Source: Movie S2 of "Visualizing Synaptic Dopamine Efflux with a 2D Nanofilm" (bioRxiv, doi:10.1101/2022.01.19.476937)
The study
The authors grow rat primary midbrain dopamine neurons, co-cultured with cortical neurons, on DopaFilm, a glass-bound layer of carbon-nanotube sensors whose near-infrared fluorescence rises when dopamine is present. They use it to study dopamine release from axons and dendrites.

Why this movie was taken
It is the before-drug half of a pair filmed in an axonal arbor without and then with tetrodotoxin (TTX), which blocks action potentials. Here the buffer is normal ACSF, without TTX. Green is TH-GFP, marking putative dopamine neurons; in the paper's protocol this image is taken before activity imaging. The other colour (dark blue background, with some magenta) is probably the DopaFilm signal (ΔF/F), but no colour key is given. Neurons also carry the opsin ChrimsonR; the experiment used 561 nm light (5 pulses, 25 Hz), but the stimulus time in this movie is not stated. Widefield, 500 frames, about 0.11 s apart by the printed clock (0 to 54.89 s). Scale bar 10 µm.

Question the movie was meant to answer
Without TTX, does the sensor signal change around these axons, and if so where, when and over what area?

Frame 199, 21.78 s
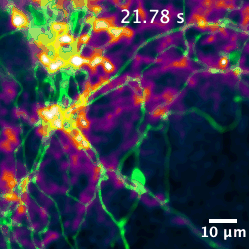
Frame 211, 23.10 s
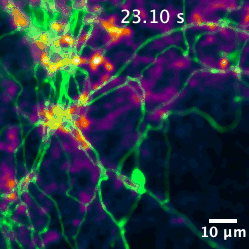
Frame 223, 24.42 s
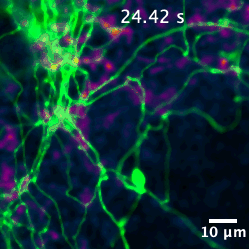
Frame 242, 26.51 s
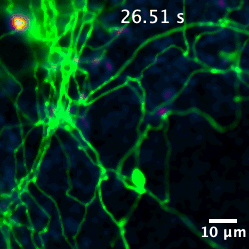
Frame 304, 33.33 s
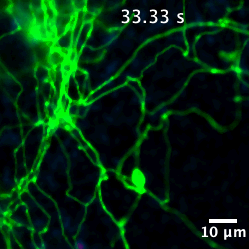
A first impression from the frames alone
Individual sites change rank between the two volleys, so the release map is not simply scaled down. Seen at nearly matched delays (about 3.0 s after the first onset at 21.78 s, about 2.9 s after the second at 36.30 s): the arm of hotspots extending outside the fascicle's lower end has near-ceiling cores after the first volley but is only moderate after the second, although hotspots inside the fascicle stay relatively bright. The base of the arching axons is as bright as or brighter than that arm after the second volley, and was weaker than it after the first. The notes treated the map as stable. A fixed film-gain map with globally weaker release should preserve rank. Inference: sites may differ in vesicle depletion, spike invasion or late release. The outside hotspot also re-brightened late in the first decay, so extra late release there could account for part of the difference.

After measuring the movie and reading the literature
Dopamine hotspots change rank between two bursts
When one patch of cultured dopamine axons released dopamine twice, 14.5 seconds apart, a few spots lost about a third of their signal while neighbours barely changed, so the second map is not just a dimmer copy of the first, although two bursts cannot show why.

Two things limit this finding from the start. There is one pair of volleys, so a lasting property of a site cannot be told from chance. And a test meant to exclude sensor nonlinearity was inconclusive: sites decaying later in the second volley (7 of 93 at the 20% level) are no more frequent than simulated noise allows.

What is seen is solid. Two field-wide dopamine volleys begin at frames 173 and 305, 14.5 s apart. About 2.9 s into each, with display colours decoded to an approximate ΔF/F, the tip of an arm of hotspots outside the fascicle falls from 35.6 to 23.6 and its middle from 36.7 to 25.3, but the base of the arching axons only from 32.1 to 30.9. All four arm/arch-base pairs reverse, over 2.0-4.5 s; ROI size and a sub-pixel shift do not matter.

It belongs to a wider but modest pattern. Of 4,536 clearly ranked pairs among 105 sites, 187 (4%) reverse; uniform scaling plus noise gives 15 on average and never above 40 in 300 runs. The ratio scatter is 0.160 against at most 0.101. Yet rank correlation is 0.85. The two arm sites are the most extreme of the 105, while the arch base is typical: the arm dropped, rather than the arch base being spared.

The likeliest cause is that less dopamine reached the film at the arm, from fewer vesicles or fewer active axons. Its tip was already lower by the third frame, and the arm decayed about 2 s earlier while the arch base hardly moved. But this is inference. Nonlinear film response or uptake remains possible, peaks are clipped, the origin of the volleys is unstated, and arm and fascicle may belong to different neurons. Late release at the arm middle is real but follows the compared frame.

No other movie opened has repeated axonal volleys. The paper's Fig. 3A shows hotspots changing rank by eye in another arbor, though its text discusses stable positions. Against this, traces from the same arbor in Figs 4C and S5E shrink fairly alike. The eLife version plots normalised peaks for ten sites and stresses stability. Population depression of dopamine release is known; bouton heterogeneity is known at fast synapses (abstracts only).

I rate this real but ordinary: a new case of a known kind, and a reminder that consistent places do not mean consistent strengths.

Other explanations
1. Clipping, colour steps, GFP overlay: against, red and blue only, reversal lasts 2.5 s and appears at unclipped levels. About 3%.
2. Drift or focus: 0.6-0.95 px shift; correcting it changes nothing. Local z-change cannot be measured because GFP is one static image. About 7%.
3. Uniform dose change with site-specific nonlinear film response or uptake: not excluded, since the count of later-decaying sites matches the null; against it only the excess spread of shifts and the size of the arm's shift. About 17%.
4. Late extra release: seen at the arm middle (31 rising to 39, about frames 204-210); inflates the later difference there but follows frame 199, and the tip deficit starts earlier. About 8% as main cause.
5. Rolling F0 baseline (leaky minimum): pre-onset signal is near zero at these sites before both volleys. About 5%.

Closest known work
Nearest: PMC9363124 (eLife version of this study; opened). Fig. 3 supplement 1A-B plots peak ΔF/F of 10 axonal ROIs normalised to the first stimulus over repeats. Same sensor and preparation; 2-3 min spacing, and it stresses stability (legend read, plot not seen). It also reads post-stimulus upward deflections as release, like the late re-brightening. Left as new: only that ranks differ at 14.5 s spacing in this one arbor.
PMC6753151 (opened): depression of striatal dopamine release set largely by axonal excitability and the transporter; population voltammetry, not single sites.
PMC13632744 (opened): single-bouton DopaFilm imaging; reproducible hotspots, active boutons with high release probability, which speaks somewhat against large chance variation; no rank change in the passages read.
PMC3457933, PMC3542534, PMC11063817 (not opened; abstracts): release efficacy differs widely among boutons, even of one axon.

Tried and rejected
Hand-placed ROIs missed hotspot centres by 4-8 px and showed no clear reversal; recentred. First common-scale fit (0.99) was contaminated by scale bar and clock; removed. Chi2 1294 for 97 sites assumes independent sites with about 5% error and probably overstates significance; the simulated null replaces it. The first null (0.050) used quiet-frame noise only and was too small; the fuller null is 0.085. Time-shifting the second map by up to 12 frames did not restore a uniform map (SD at least 0.149, a check, scale-bar sites included). Dropped: the claim that opposite time shifts exclude a common dose with fixed gain, and that many sites grew (only 1-5 at z>3). Peaks are clipped at central sites, so peak release cannot be ranked. No usable repeated volleys in S4/S5.

